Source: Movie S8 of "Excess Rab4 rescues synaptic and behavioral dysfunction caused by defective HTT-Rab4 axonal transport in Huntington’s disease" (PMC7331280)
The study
The authors use Drosophila larvae, mouse brain extracts and human neurons to ask which vesicles carry huntingtin (HTT, the Huntington's disease protein) along axons, and which proteins and motors are involved.

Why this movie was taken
It belongs to a set of two-colour movies testing pairs of tagged proteins in living axons. A dissected third-instar larva expresses HTT15Q-mRFP (red; human HTT with a non-pathogenic 15-glutamine repeat) and Rab11-GFP (green; a recycling endosome marker). Both colours were recorded simultaneously through a beam splitter, in axons of the mid-region of the larva, and are shown merged; yellow means red and green signal overlap. One of the caption's two sentences names the red label Rab4-mRFP, probably a slip. The methods give 150 frames at 500 ms exposure (75 s in all); this file has 126 frames and no printed clock, so its exact timing is unsure. The white scale bar has no stated length. The yellow arrow in the first frame was added by the authors. The cell body and synapse ends are not labelled.

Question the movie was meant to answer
How do the HTT and Rab11 signals behave over time in the axons, and what is the relation between them?

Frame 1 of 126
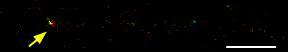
These larval motor and sensory axons are long cables of microtubules with their plus ends toward the synapse, along which kinesins carry vesicles outward and dynein carries them back to the cell body. Each vesicle's membrane carries Rab GTPases that help define its identity and recruit effectors. Rab11, when GTP-bound, marks recycling endosomes, which return internalised receptors and membrane to the cell surface. HTT is a large scaffold that, in other work, links vesicles to dynein–dynactin and, through HAP1, to kinesin-1. With 15 glutamines it should behave as the normal protein. The test here is whether HTT and Rab11 share a moving carrier: two signals overlapping once could be neighbours within the resolution limit, whereas travelling, pausing and turning together would argue for one vesicle, though not for direct binding.

At the start, the axons hold sparse puncta, as expected for discrete membrane cargo. The marked punctum has overlapping HTT and Rab11, but HTT signal extends to one side of it, so this may be two carriers in contact or one that moved during the exposure. Farther along, a Rab11 punctum shows little HTT, and fainter HTT-rich spots lie between, so the overlap looks partial. A single frame cannot show motion, and with the axon ends unlabelled, direction cannot yet be assigned.

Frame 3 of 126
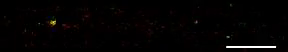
HTT and Rab11 now look more as if they share one carrier. The HTT signal that lay beside the marked punctum has merged into a single compact spot, first HTT-weighted and then balanced between the two labels. A membrane is unlikely to gain or lose that much HTT or Rab11 in about a second, so the shifting balance is probably noise and compression in a faint signal rather than cargo exchange. Two carriers closer together than the resolution limit remain possible.

The punctum advances only slightly along the axon, a small fraction of the scale bar. The separate Rab11 punctum and another faint spot shift the same way by a similar amount, so slight movement of the dissected larva could explain this as well as kinesin or dynein stepping. The carrier may be paused or just starting to move. The separate punctum now looks less purely Rab11, so my earlier reading of it as HTT-poor is not secure.

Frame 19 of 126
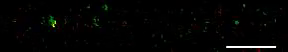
A Rab11 carrier is now being driven along the axon while the marked HTT–Rab11 punctum stays put. The separate punctum beyond it shifts slightly, pauses, then runs away from the marked punctum, covering about four-fifths of the scale bar in total, most of it in the second half of the interval. Such a pause followed by a directed run fits a motor engaging a microtubule, but kinesin and dynein cannot be told apart without knowing the axon's polarity. Drift of the larva cannot explain this run, because the marked punctum only jitters within its own width. The runner is Rab11-weighted in most views, with clear HTT overlap only once, at frame 17, so it gives little support for shared transport.

On a neighbouring track a faint HTT-rich spot with little Rab11 goes the opposite way, about 0.7 scale bar between frames 8 and 19, though it is undetectable for several frames midway. If it is one carrier, HTT also travels without detectable Rab11.

The marked punctum may be tethered, or held by weak or opposing motors. HTT and Rab11 stay close there, but their balance fluctuates and they sometimes occupy different sides, so adjacent vesicles are plausible, although noise and compression could also separate the labels.

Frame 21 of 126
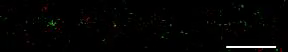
The marked HTT–Rab11 punctum is still held in place, with no directed run over these two steps (about a second if the stated exposure applies). Its label balance swings from Rab11 with strong overlap, to a distinct HTT-rich side, to mostly Rab11 in a dimmer, ragged spot. A membrane would not be expected to shed and regain scaffold and Rab this fast, so I read this as noise, compression or slight focus change, not HTT leaving the carrier. It neither supports nor excludes two vesicles held side by side.

The Rab11 carrier that had been running is barely detectable, but faint Rab11-weighted signal lies where its run would take it, about 0.2 scale bar farther on, so it has probably kept going at the same pace. The HTT-rich spot on the neighbouring track continues the opposite way by about 0.2 scale bar and now passes behind the marked punctum, still with little Rab11. Another faint HTT-weighted spot ahead of the marked punctum lasts two frames, perhaps HTT on another carrier, but it is close to the noise. Co-transport remains untested here.

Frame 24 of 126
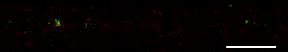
The marked HTT–Rab11 punctum now appears to creep along its axon, as if its motors are beginning to win against whatever held it. It shifts the same way in each step, toward where the Rab11 runner went, covering about a tenth of the scale bar in all. That is still less than its own blurred width. Whole-larva drift is unlikely, because a faint spot near the far end, too dim to assign a label, moves steadily the opposite way, which fits bidirectional transport on parallel microtubules.

HTT overlaps Rab11 strongly at the punctum both early and late in this small advance, with a mainly Rab11 moment between. The return of overlap at the new position gives weak first support for a shared carrier, though two attached vesicles would look the same.

Far ahead, a compact Rab11 spot with some HTT overlap becomes clear exactly where the runner's path had led, and it has not moved over these frames. It is probably the runner, now stopped, as if its motor had detached or met a load.

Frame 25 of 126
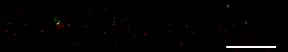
The marked HTT–Rab11 carrier barely advances in this step, so the slow creep has not yet become a directed run. Its brightest point, where the two labels overlap, stays essentially where it was. The ground already gained is kept: the carrier now sits about 0.14 scale bar beyond the place it held at frame 21, more than its usual jitter. Motors may have won a short hop and are now held again by a tether or by opposing motors.

Rab11 now trails to one side of the overlap and HTT lies on the other, ahead along the axon. Two touching vesicles could look like this, but the HTT patch is blocky and compression probably shapes it, so one frame does not show the labels parting.

The faint spot near the far end slips a little farther the opposite way, which supports independent movement on another track. The distant Rab11 spot dims almost in place, so the runner is paused.

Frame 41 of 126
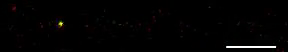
The marked HTT–Rab11 carrier remains held while other cargo moves past on nearby tracks. Over sixteen frames, about 8 s at the stated exposure, it wavers and gains less than its own width, but it never gives back the short hop it made before frame 25. HTT and Rab11 overlap again in most views and end as one compact spot, so their apparent parting did not last. This persistence favours a stable association, but a paused carrier cannot test co-transport. The spot twice shows two lobes across the axon, so vesicles docked side by side remain possible, as does compression.

Two other carriers reverse. The faint far spot runs about half a scale bar back toward the marked carrier, slows at frames 36–38, then turns and sets off outward again by frame 41. The stopped Rab11 runner goes back about half a scale bar by frame 32, faint for several frames on the way, then advances, pauses and is last seen at frame 39. Such turns fit carriers bearing both kinesin and dynein, and neither shows clear HTT. Between them and the marked carrier, an HTT-rich spot with little Rab11 sits nearly still from about frame 30, as if docked.

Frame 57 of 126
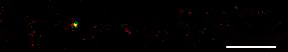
The marked HTT–Rab11 carrier finally breaks free and moves along its axon, the first useful test of co-transport here. It edges forward until about frame 52, then gains speed and covers most of its roughly 0.3 scale-bar advance in the last few frames. Its motors have probably overcome a tether or opposing motors, although the axon's polarity, and so kinesin versus dynein, remains unknown. A fainter Rab11 spot far ahead, with little detectable HTT, moves the same way in bursts but slows as the marked carrier accelerates, so whole-larva drift cannot explain both.

HTT and Rab11 overlap before the advance and again at the new position, which strengthens the case that they travel together on one carrier, or on two vesicles bound side by side. In between, the spot dims and HTT appears to trail Rab11. Because both colours were recorded simultaneously, this is not a timing lag; noise or compression probably causes it, and overlap returns soon after.

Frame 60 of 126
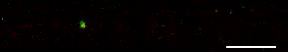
The marked HTT–Rab11 carrier moves on in the same direction, gaining about 0.15 scale bar, but its motors may not be the cause. The faint Rab11 spot far ahead shifts by almost the same amount and in the same rhythm: a small step, a larger one, then a small one, though it is barely detectable at the end. Two independently driven cargoes could match by chance, but movement of the larva or its nerve would explain this more simply. These steps therefore add little to the co-transport test. The earlier advance, when the two spots changed speed differently, remains the better evidence for motor-driven movement.

Rab11 dominates the carrier throughout. HTT seems to lag behind, then lies along one edge, then overlaps a Rab11-weighted compact spot. A fixed HTT–Rab11 pair would probably not rearrange this quickly, so noise and compression are likelier than HTT detaching. Continued association remains plausible, on one membrane or two joined vesicles.

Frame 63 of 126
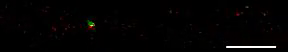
The marked HTT–Rab11 carrier keeps moving the same way, gaining about another 0.16 scale bar. It takes two small steps, then one that covers roughly half the distance. The faint far spot also moves outward but gains only about half as much, so uniform movement of the nerve cannot account for the whole advance. Together with the earlier advances, this looks increasingly like sustained motor-driven transport, with a motor team that slows but does not reverse.

Rab11 dominates at first, with HTT faint at the leading edge and then barely detectable. At the newest position HTT is clear again, overlapping Rab11 in a band and extending beyond it across the axon. HTT is unlikely to have been newly recruited within half a second: HTT-like specks appear elsewhere in the same frame, so detection or compression probably changed. HTT at the advanced position supports co-transport, but the side-by-side lobes keep two joined vesicles possible.

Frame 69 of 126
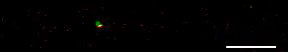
The marked HTT–Rab11 carrier keeps moving the same way but at about half its previous average pace, gaining roughly 0.16 scale bar in six steps. It moves, nearly stalls around frames 65–67, then picks up again without reversing. A very faint spot near the far end, too dim to assign a label, follows the early steps and the slowdown, so nerve movement may have contributed there. That spot then barely moves while the carrier advances over the last two steps, a difference that better fits the carrier's own motors, perhaps recovering from a brief load or partial detachment.

After a mainly Rab11 moment, HTT overlaps Rab11 through five successive positions, most strongly at frame 67. This is the longest run of overlap during movement so far, and it strengthens the case for co-transport. Rab11 repeatedly lies to one side across the axon and the overlap to the other, as two joined vesicles might, but slight misalignment of the beam-splitter images could do the same.

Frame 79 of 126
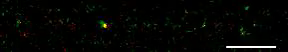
The HTT–Rab11 carrier is slowing down: it gains only about 0.1 scale bar over these ten frames. Most of that comes by frame 74; it then nearly stalls until 77 and edges on slightly by 79, without reversing. The far spot barely shifts during the early advance, so drift of the nerve does not readily explain it. Motors that engage briefly against a load or an obstacle would produce this stop-and-go motion.

HTT and Rab11 overlap in every sampled view, both moving and stalled, which strengthens the case for co-transport. From frame 72 the overlap sits on the leading side with a Rab11-rich lobe behind. This order is steadier than the earlier rearrangements, and fits two joined vesicles, an uneven membrane, or a small registration offset.

Other cargo stays independent. The far spot slips back toward the carrier from about frame 76, by less than 0.1 scale bar so far, and looks Rab11-weighted at 79, while a second faint spot on the carrier's own line moves slowly outward. Specks brighten everywhere in frame 79, so the many other new spots there probably reflect detection or compression and not arriving vesicles.

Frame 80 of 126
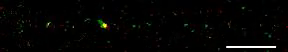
The HTT–Rab11 carrier is paused: its overlapping core does not advance in this step, about half a second at the stated exposure. Its motors are probably still held by a load, an obstacle or opposing motors, and one step cannot show whether the stop-and-go run has ended.

HTT and Rab11 keep the order they have shown since frame 72, with Rab11 behind and the overlap ahead, and a little HTT now extends beyond the leading side. Two joined vesicles could look like this, but so could one small carrier imaged with a slight offset between the two colours, which would give exactly this Rab11–overlap–HTT sequence. The association persists, but a stationary carrier adds nothing to the co-transport test.

The Rab11-weighted far spot is still there and slips a little farther back toward the carrier, continuing the movement it began a few frames earlier. Its motors therefore work in the opposite sense while the marked carrier stands still, which argues against drift of the nerve. A second Rab11-weighted patch near it at frame 79 has vanished and was probably noise.

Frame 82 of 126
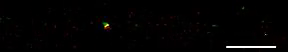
The HTT–Rab11 carrier is still essentially paused. Its overlapping core holds its place for one step, then edges forward by about 0.04 scale bar, less than its own width. The far spot stays put throughout, so the nerve is not drifting noticeably. A second faint spot, on the carrier's own line and ahead of it, meanwhile runs outward by nearly 0.2 scale bar. Other cargo can move along this part of the nerve, so whatever holds the marked carrier is probably local to it or its own axon.

HTT and Rab11 draw together into one compact, almost fully overlapping spot, then spread again with Rab11 on one side across the axon, overlap in the middle and HTT on the other. HTT remains slightly ahead along the axon in both views, so the earlier order is reduced but not reversed. A fixed offset between the colours, an uneven membrane or two joined vesicles could all keep such an order, while noise and compression probably account for how tightly the labels overlap from frame to frame. The labels stay together, which supports stable association but adds no test of shared movement.

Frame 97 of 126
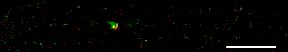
The HTT–Rab11 carrier stays near its stopping place for about ten frames, then sets off again, so its stop-and-go run had not ended. It edges forward until about frame 86, slips back about 0.07 scale bar by frame 91, then gains roughly 0.16 scale bar in the last five frames, in its earlier direction. The slip builds over five frames and appears in both labels, so it exceeds jitter and may be a brief win for opposing motors or recoil under load. The faint Rab11-weighted far spot shifts back early in the pause, stands still while the carrier slips, and moves only slightly as the carrier restarts, so nerve drift does not readily explain the slip or the departure. The second spot on the carrier's line runs on outward until about frame 85, then is lost. The motors probably re-engaged or overcame a load; whether they are kinesin or dynein remains unknown.

HTT overlaps Rab11 both before and during this restart, and the two labels shift back together during the slip, which adds to the case for co-transport. After a mainly Rab11 moment at frame 85, HTT still lies on the leading side and Rab11 behind. Two joined vesicles or a colour offset both remain possible.

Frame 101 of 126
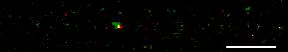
The HTT–Rab11 carrier keeps going in its earlier direction but loses speed, so its restart has not built into a fast run. It gains roughly 0.08 scale bar in four small steps, with no reversal, as a motor team working against a load or obstacle might. A faint far spot, Rab11-weighted in frames 99 and 101, moves the same way and also slows. It appears to travel somewhat farther than the carrier, which uniform nerve drift would not readily produce, but drift could contribute, so this slow advance is weaker evidence for motors than the restart itself.

HTT and Rab11 stay together throughout, adding to the case for co-transport. Their overlap is strongest in frames 99–100, as a band along one side of the Rab11-rich lobe; by 101 it is compact, with HTT extending ahead and Rab11 behind. The recurring order fits two joined vesicles, an uneven membrane or a colour offset, while the changing amount of HTT ahead is probably noise or compression rather than HTT redistributing.

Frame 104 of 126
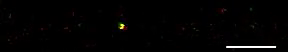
The HTT–Rab11 carrier inches on in its earlier direction, gaining about 0.06 scale bar with most of it in the last step, but motors need not be responsible. The faint Rab11-weighted far spot shifts the same way by nearly the same amount, so slight nerve movement could explain both. A faint HTT-weighted patch near that spot barely shifts, which would argue against drift, but it is undetectable at frame 103 and too close to noise to rely on.

HTT and Rab11 now overlap across most of the carrier, the overlap broadening at 103 and dominating a compact spot at 104. The Rab11-rich lobe behind hardly moves while the core edges forward, then vanishes. A vesicle left behind should remain visible, so this lobe was probably partly compression residue, which weakens its use as evidence for two joined vesicles. A little HTT still leads. The tight overlap supports a shared carrier, but this small advance adds little to the co-transport test.

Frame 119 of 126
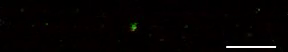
The HTT–Rab11 carrier makes one more advance and then stalls. It gains about 0.23 scale bar by frame 111, drops back about 0.07 by 114, and has only regained that ground by 119. The faint far spot moves the same way but covers roughly half the distance, so uniform nerve drift cannot explain the whole advance. It does not follow the slip back, which is larger than the carrier's jitter and lasts several frames, so a short pull by opposing motors or recoil under load is more likely than measurement noise.

HTT still overlaps Rab11 and extends ahead at frames 107–108, supporting co-transport through the first half of the advance. From 109 onward the carrier is almost entirely Rab11 in every view, the most persistent loss of overlap so far. HTT could have dissociated, but the drop is abrupt, the carrier's Rab11 signal also falls by about half, and specks of both labels fade across the field at the same time. Weaker detection or compression is therefore likelier, and gradual bleaching is not. Whether HTT accompanies the last part of the advance cannot be judged.

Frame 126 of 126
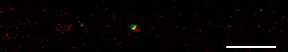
The HTT–Rab11 carrier ends the movie paused: it shifts by no more than about 0.03 scale bar, within its jitter. The faint far spot creeps ahead slightly more until frame 124, then stops, so nothing here points to a new motor-driven run.

Rab11 dominates through frame 124, with only traces of HTT at one edge. In the last two frames HTT clearly overlaps Rab11 again and extends ahead and to one side. HTT-like specks brighten across the field at the same moment, so detection or compression probably changed; fresh recruitment is less likely. This weakens the idea that HTT dissociated after frame 109, and its overlap on both sides of the last advance suggests, without showing directly, that it travelled the whole way.

Over the movie, this one carrier repeatedly pauses and advances in one net direction with both labels, slipping back only briefly twice, which supports co-transport. Two joined vesicles remain possible and direct binding is untested. The association is not universal either: other Rab11 carriers showed no lasting HTT, and at least one faint HTT-rich spot carried no detectable Rab11.

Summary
Motors carry vesicles along axonal microtubules. Rab11 marks recycling-endosome membrane, and HTT is known from other work as a scaffold linking vesicles to dynein and kinesin (PMC3610688). Here one carrier bearing HTT and Rab11 could be followed throughout. Times assume 0.5 s per frame.

The carrier was held for roughly the first 20 s (to frame 41), apart from one short hop at frames 21–25 that it kept. It broke free by frame 52 (26 s) and made its fastest run, about 0.56 scale bar in 6 s, to frame 64. It slowed, nearly stopped by frame 76 (37 s), slipped back about 0.07 scale bar at frames 86–91, restarted, gained another 0.56 by frame 111 (55 s), slipped back again by a similar amount, and ended stalled at about 62 s. Altogether it travelled about 1.7 scale bars in one net direction, as expected of motors working intermittently against a load, tether or opposing motors. Other cargo moved independently. A Rab11 carrier ran ahead early, stopped, turned back and advanced again. A faint far spot, Rab11-weighted when bright, reversed three times: back about 0.9 scale bar (frames 20–37), outward 1.0 (38–70), back 0.3 (76–87), then outward again. Traffic was therefore bidirectional, and drift of the nerve cannot explain the overall movement. Kinesin and dynein cannot be told apart because the axon's polarity is unknown.

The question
The movie answers it partly. HTT and Rab11 stay associated on one carrier while it pauses, advances and slips back. They overlap before and after the run began (frames 41 and 57), through successive positions in frames 65–69, during the slip and restart (86–108), and again at the end (125–126). This supports co-transport. HTT became hard to detect from frame 109 to 124, but the drop was abrupt, Rab11 and specks across the field dimmed with it, and HTT returned as the specks did, which favours a detection change over dissociation.

Two joined vesicles remain possible, and direct binding is untested. The relation is not shown to be general. This is one carrier; the early Rab11 runner overlapped HTT clearly only once, and faint HTT-rich spots, one moving the opposite way and one nearly still, showed little Rab11.

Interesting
1. HTT and Rab11 may share only some carriers. A faint HTT-rich spot with little Rab11 appeared to travel toward the other end of the axon early on, while the Rab11-weighted runner, at its best nearly twice as fast as the HTT–Rab11 carrier, went outward. Different partners might recruit different motors. Confidence is low: there are one or two of each, and faint label could be missed. Kymographs of many carriers in axons of known polarity, with and without HTT depletion, would test it.

2. The HTT–Rab11 carrier kept its direction through long pauses and two brief slips, whereas the far spot and the runner turned round and ran. Its direction may be set by a stable motor complement, with pauses from obstacles or tethers. Confidence is moderate for the pattern, low for the cause. Labelling microtubules and mitochondria, or reducing kinesin or dynein, would help.

3. HTT trailed Rab11 along the axon around frames 46–58, then led it in every frame from 69 to 108, while staying displaced to the same side across the axon nearly throughout. A constant colour offset could explain the sideways displacement but not the change along the axon, which would fit joined vesicles or membrane domains turning. Confidence is low, because the shifts are tiny and compression smears the colours. Bead calibration, swapped fluorophores, uncompressed data and super-resolution could decide.

